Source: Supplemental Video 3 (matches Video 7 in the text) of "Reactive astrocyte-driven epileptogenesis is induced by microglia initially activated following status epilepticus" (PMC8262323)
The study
The authors induce status epilepticus (SE, a prolonged seizure) in adult male mice with pilocarpine and examine how microglia and astrocytes behave in the hippocampus in the following weeks, and whether they bear on later seizure susceptibility.

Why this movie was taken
It belongs to the tests with PLX5622, a CSF1R antagonist given in the chow to deplete microglia, from 7 days before SE to 7 days after. Two-photon imaging of astrocytes in acute hippocampal slices, CA1 stratum radiatum. Grey signal is a calcium indicator, brighter when calcium rises; the text suggests the dye Fluo-4AM, the figure legend says astrocyte-expressed GCaMP3, so which is unsure. Left, "PLX5622 Cont": PLX5622 diet, control, presumably without SE. Right, "PLX5622 D29": PLX5622 diet, presumably day 29 after SE. Scale bar 20 µm. No clock is printed; frame interval unknown.

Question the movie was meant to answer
In mice fed PLX5622, how do the size and frequency of astrocyte calcium signals compare between control and post-SE slices?

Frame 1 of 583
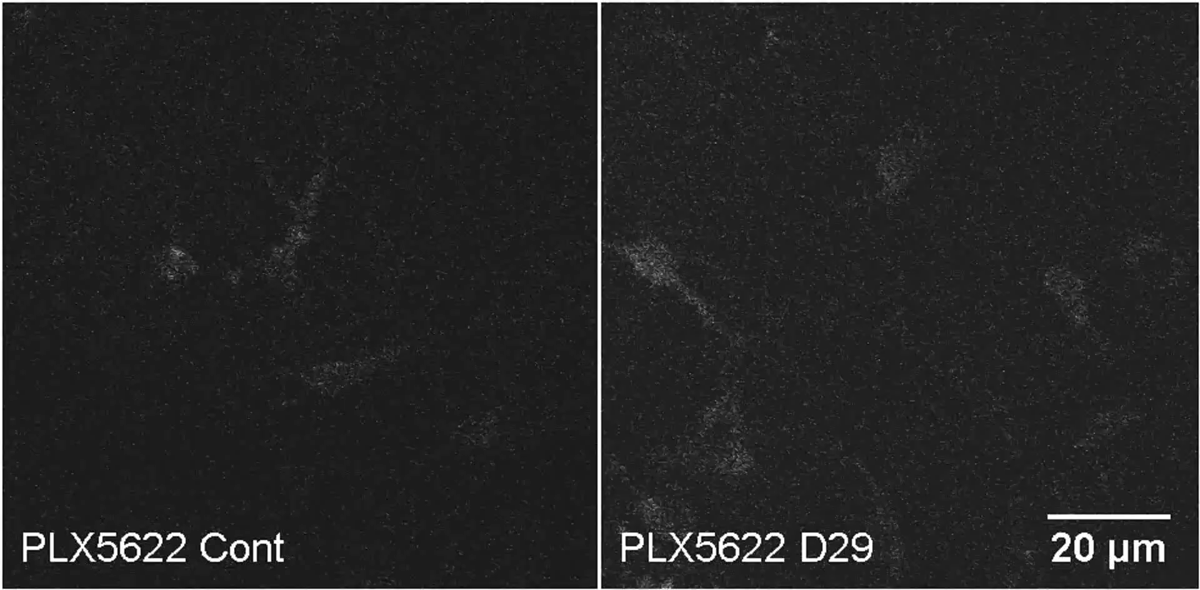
Astrocytes in CA1 stratum radiatum tile the neuropil where Schaffer collaterals contact pyramidal dendrites, and here both slices show them at or near resting calcium. In the control slice, a few compact somata and one or two elongated cell bodies or thick processes stand only slightly above background; in the post-SE slice, several somata are equally faint, one extending a tapering main process. The fine leaflets around synapses are not resolved, so silence there cannot be judged. A few more cells are visible after SE, but a single plane and uneven indicator loading or expression could explain that.

Astrocytes are known to signal largely by calcium: transmitters and ATP act on Gq-coupled receptors, IP3 releases calcium from the endoplasmic reticulum, and SERCA pumps take it back up, giving transients lasting seconds to tens of seconds. Entry through membrane channels adds local events in processes.

After SE, reactive astrocytes can become hyperexcitable, and activated microglia may help drive this through cytokines or purines. PLX5622 blocks the CSF1R signal that microglia need to survive, so the comparison asks whether astrocytes still acquire larger or more frequent signals when microglia were depleted around the seizure. One frame shows only the baseline.

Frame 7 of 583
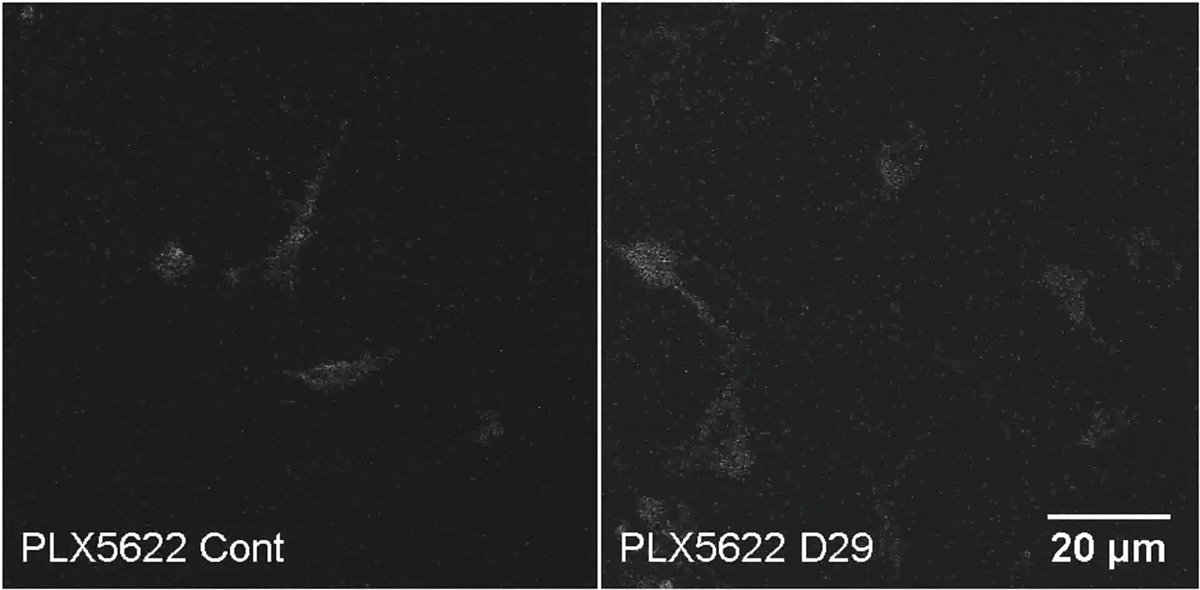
Astrocytes in both slices stay close to resting calcium, with store release and entry presumably balanced by SERCA and plasma-membrane extrusion. The same somata and thick processes persist in place, and no cell shows a complete rise and fall or a wave passing to a neighbour. The second elongated control cell, the one lying apart from the others, brightens over the last two frames by more than its usual flicker, so it may be at the foot of a small transient.

In the post-SE slice, the brightest soma's main process can now be followed toward a neighbouring cell, and its path was already intermittently visible, so this is not growth. The two may touch or merely overlap in this plane. Astrocytes are commonly coupled by connexin gap junctions, but with both steady, nothing here tests coupling. This short quiet stretch, of unknown duration, says little about event frequency in either slice.

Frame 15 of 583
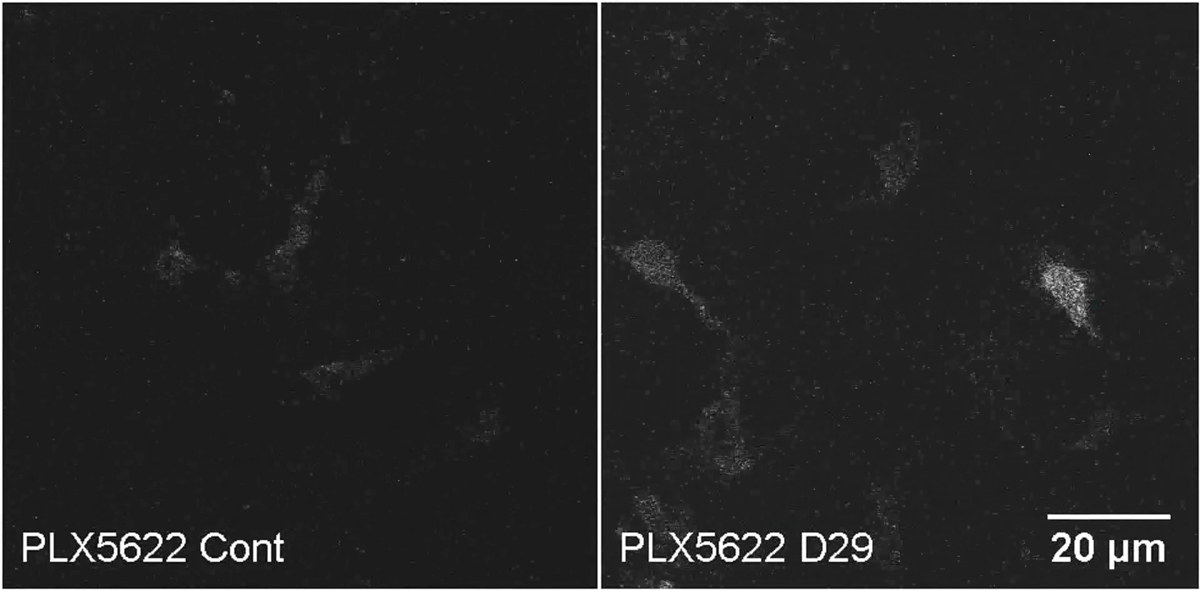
One astrocyte in the post-SE slice has begun a somatic calcium transient, the first large event in either slice. Its soma stays at rest through frame 12, is plainly brighter by frame 14 and brighter still at frame 15, with the rise filling the cell body and the base of its tapering process. So fast a rise across the whole soma, after a flat baseline, fits regenerative IP3-receptor release from the endoplasmic reticulum, each opening sensitising its neighbours; the trigger is unseen. The process brightens about a frame behind the soma.

Neighbouring astrocytes, including the pair linked by a process, do not follow, so there is no intercellular wave so far. In the control slice, the second elongated cell peaks at frame 8 and is back near rest by 11. Its trace rises and falls within about six frames while the first elongated cell stays flat, so this was probably a small calcium transient of one cell. Signalling thus persists in both slices after PLX5622; single events cannot show which is more active.

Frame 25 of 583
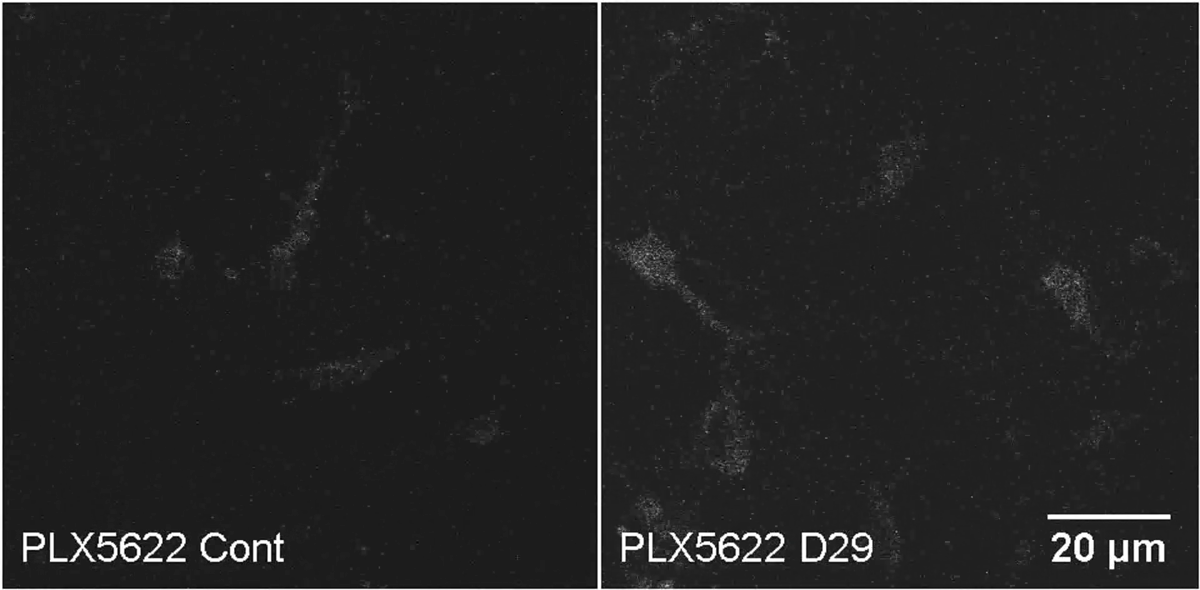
The post-SE astrocyte now completes its transient. Calcium in the soma peaks around frames 15 to 18, is falling by frame 22, and by frame 25 has come most of the way back. The tapering process is signalling farthest along its length at frames 18 to 22, slightly behind the soma, so the event probably spread outward by regenerative release or diffusion. A faint surround at the peak may be this cell's fine branches, though soma glare could contribute.

The fall takes longer than the rise, as expected if IP3 receptors open cooperatively and then close as calcium inhibits them and IP3 is degraded, while SERCA and plasma-membrane extrusion clear the cytosol; indicator buffering would also slow it. The signal spends about eight frames above half its peak.

Neighbouring astrocytes stay near baseline throughout, so the event remained within one cell and gives no sign of gap-junctional or ATP-driven spread. Control astrocytes show only flicker over these frames. One large event here is too few to compare frequency.

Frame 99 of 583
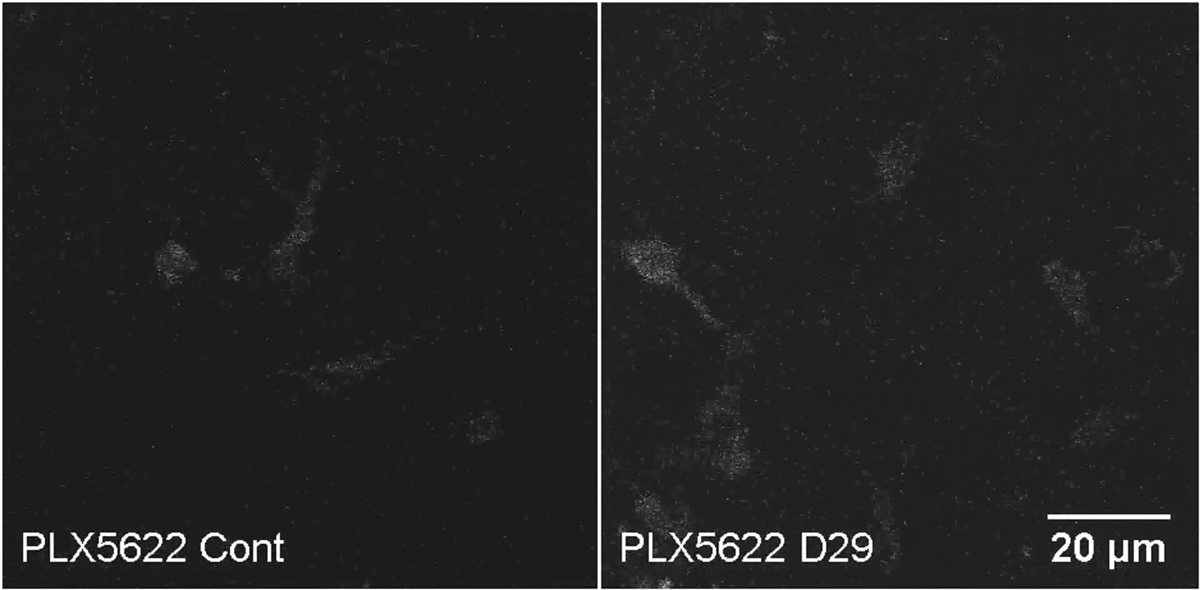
The post-SE astrocyte that fired has finished clearing its calcium and rests again. The small excess left in its soma at frame 25 is gone by about frame 30, and the cell stays flat to frame 99. SERCA and plasma-membrane extrusion have therefore restored the baseline, with no sign of a sustained plateau or regular oscillation. Its stores have probably refilled, so the silence more likely reflects a lack of fresh IP3 drive than empty stores, though the movie cannot separate these. The linked pair also holds steady, which argues against a delayed spread of that event.

Elsewhere after SE, a process near the field edge lights up briefly around frames 87 to 100, and a smaller patch near the opposite margin around 81 to 88, both without a soma.

In the control slice, the first elongated cell's side branch brightens alone around frames 78 to 82 while its trunk stays flat, so one branch can signal without recruiting the cell. Near the end the second elongated cell rises around frame 96 and the compact soma climbs from about 91 to a clear excess at 99, probably the start of modest rises in both.

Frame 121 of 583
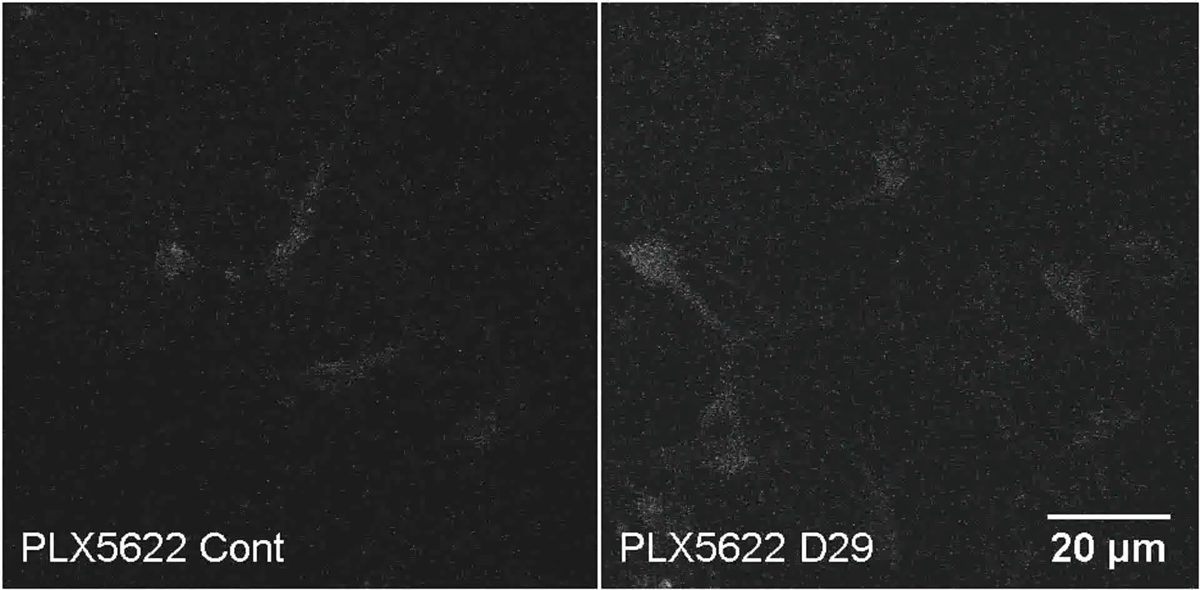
Three control astrocytes show modest calcium rises that overlap in time. The compact soma stays raised from about frame 97 to 120, and the second elongated cell rises again around 102 to 112. In the first elongated cell only the far process signals: its outermost stretch peaks at frame 102 and the part nearer the body at 105 to 106, so the signal moves inward by roughly 10 µm in three or four frames and dies before the trunk, which stays flat. In awake mouse hippocampus, many astrocyte events likewise start in distal processes and some fade without activating the soma (PMC11089000). A focus shift is a poor explanation, because the trunk and a fourth, isolated control cell do not change and the slice drifts only slowly and steadily.

The overlap may reflect shared transmitter input or chance; no front passes between the cells. The post-SE astrocyte that fired and its linked neighbours stay near baseline, with no repeat or delayed spread. The added grain at frame 121 covers both slices and is not calcium.

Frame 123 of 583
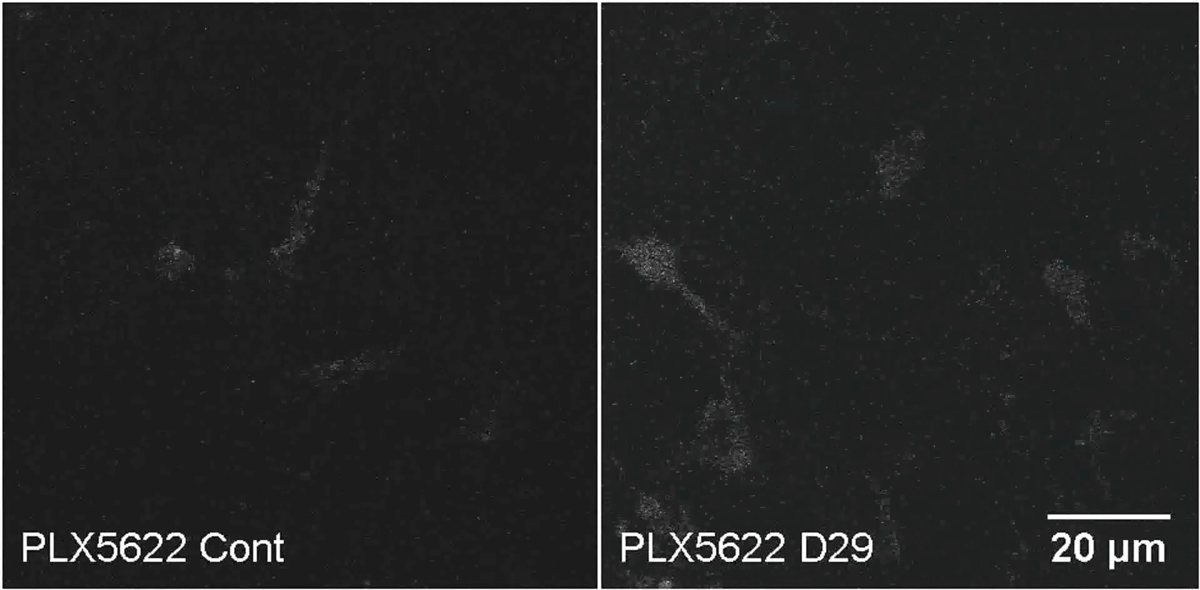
Astrocytes in both slices remain near resting calcium, and none begins a clear transient. In the post-SE slice, two somata outside the linked pair look slightly fuller at frame 123 than at 122. The background grain falls in both slices over these frames, which can sharpen cell outlines without any calcium change, so this counts as the foot of an event only if they keep climbing. The control astrocytes hold or fade slightly.

The lower cell of the linked pair keeps a ring-like outline around a dark centre about 4 to 5 µm across in all three frames, so this is structure rather than signalling. The centre could be a nucleus that excludes the indicator, or a capillary or another cell body wrapped by astrocyte processes; this plane cannot decide. The process between the pair thins and reappears within the flicker, giving no sign of calcium passing along it.

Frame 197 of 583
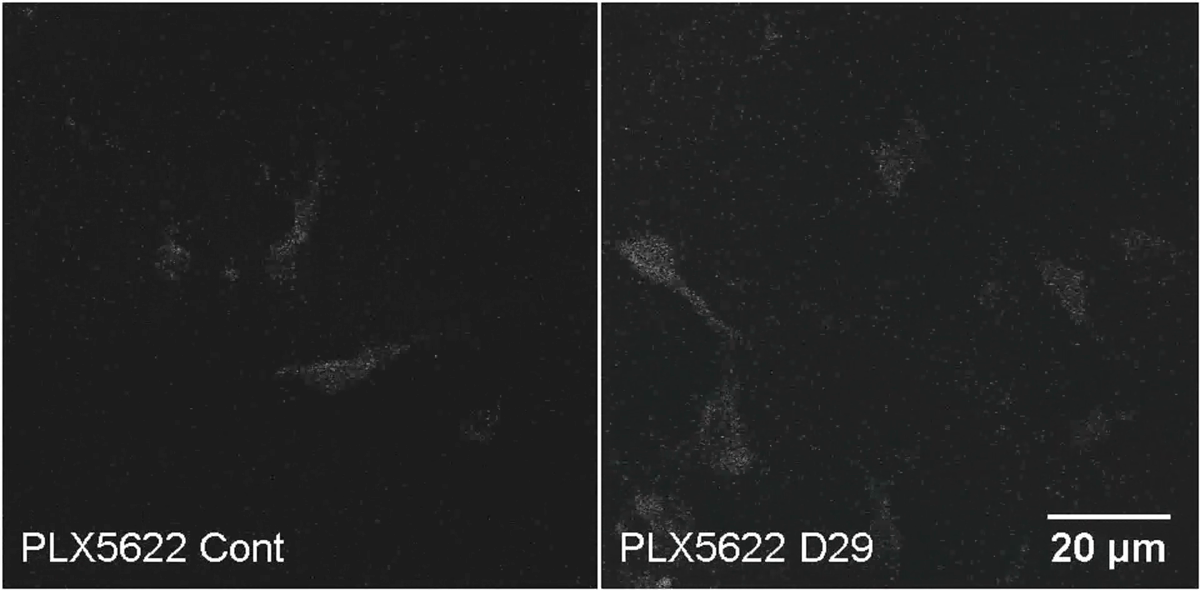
Control astrocytes signal one after another rather than together. The compact soma fires a clear transient around frames 164 to 170, peaking at 167 at nearly twice its resting signal, then settles with only a small excess. The second elongated cell stays faint until about frame 190, then brightens within a few frames and is clearly raised at 197, with its tapering ends visible farther out. The compact soma and the first elongated trunk do not rise with it, so store release within one cell, filling existing processes, is the likelier reading.

After SE, calcium rises mostly in small patches of processes while every resolved soma stays near baseline. A patch about 12 µm from the astrocyte that fired first brightens around frames 120 to 142, peaking at 135, and the same place signals again from about 184 to 200. Another patch shows at 136 to 149. A thin process beside the lower-right soma lights up abruptly at about frame 171, peaks near 174 and is gone by 186. In other work such local events far outnumber somatic ones and arise partly by IP3-dependent release and partly by other routes (PMC8216559).

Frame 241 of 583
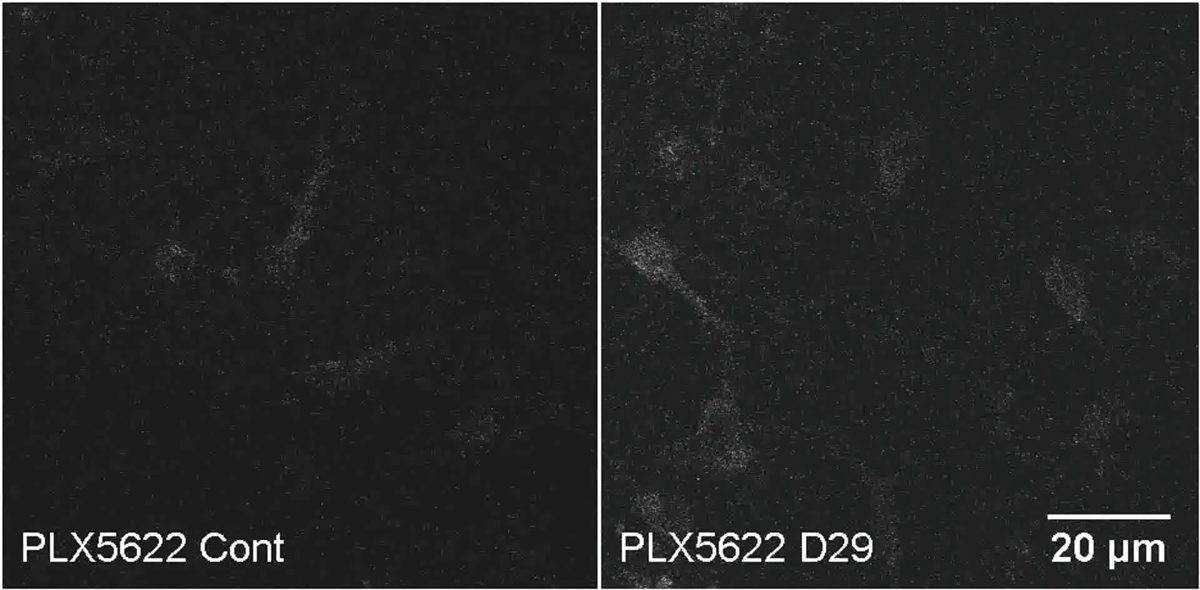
Astrocytes after SE are now signalling in small patches of neuropil away from the resolved cell bodies. Between the central somata, a patch barely visible at frame 219 is clearest at 226, about 10 µm across, and has largely faded by 234, as a brief calcium rise in fine processes would, whether from local store release or membrane entry. At frame 239 a second, compact spot appears above the linked pair's upper soma and has widened by 241, beside a fainter streak that was already present. It stands above the extra grain in both slices, so it may be the start of an event in a process territory or in a cell too dim to see at rest. The linked pair stays steady, which argues against a shared wave or a large focus shift.

In the control slice, the second elongated cell declines in steps and is back near rest by about frame 216, completing a modest single-cell transient that lasted some 20 frames. A neuropil patch beyond the compact cell shows at 200 to 210 and again from about 226. Patchy signalling is therefore present in both slices.

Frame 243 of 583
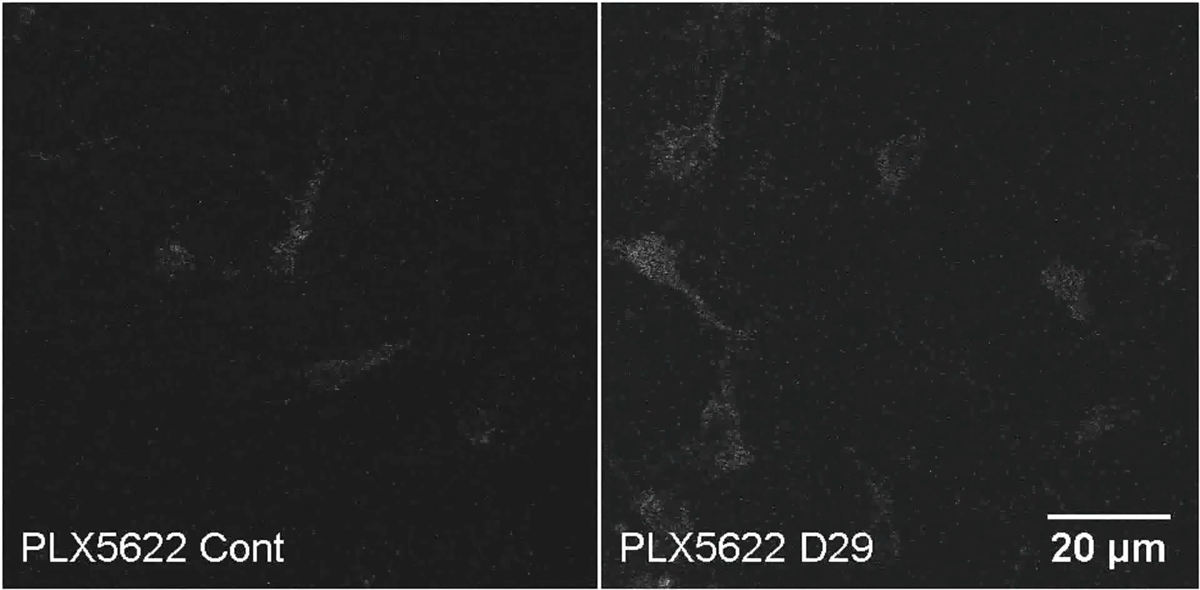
A calcium event after SE is spreading from a patch of fine branches into the process it belongs to. The compact spot at frame 241 widens over two frames to an irregular, spongy patch about 10 µm across, and a process running away from the linked pair then becomes clear for about another 10 µm. The patch leads the process by a couple of frames, so release probably began there and travelled along the process, each pulse of calcium sensitising the next IP3 receptors. A process cannot grow that fast; calcium is making existing structure visible, and it brightens while background grain falls.

No resting cell body is visible at the patch, and its outline is spongy rather than smooth, so it is more likely the branched end of a process than a soma, although a soma just out of the plane remains possible. The faint streak beside it fades by frame 243.

The linked pair stays near baseline, so there is no sign of spread to it yet. Control astrocytes show no new somatic transient.

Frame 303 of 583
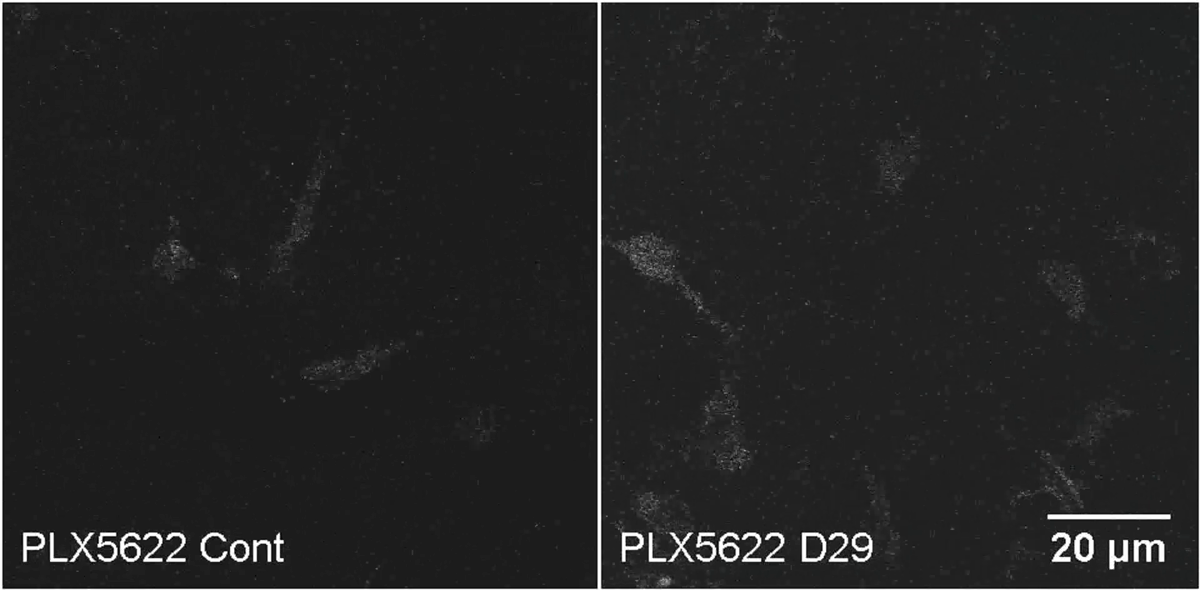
The post-SE event above the linked pair ends with its process outlasting the patch where it began. By frame 253 the patch has lost most of its signal, while calcium is still about half-maximal along the process; by 263 both are clear. That order fits release travelling away from the patch while SERCA and extrusion empty it, although slower clearance in the process would look similar. The streak beside it returns briefly around 250 to 258, so it was a real local signal. The linked pair stays steady throughout.

At frame 303, a forked process lights up beside the lower-right post-SE soma, from a standing start at 301, while that soma stays flat. It lies about 8 µm from the thin process that signalled around 174, so these are neighbouring branches, perhaps of one astrocyte, rather than one site repeating.

In control, the neuropil patch beyond the compact cell has its strongest event, peaking at 248 over about 10 µm and gone by 257. The second elongated cell rises modestly from about frame 282, strongest at 300, and the compact soma shows a small rise at 300 to 302.

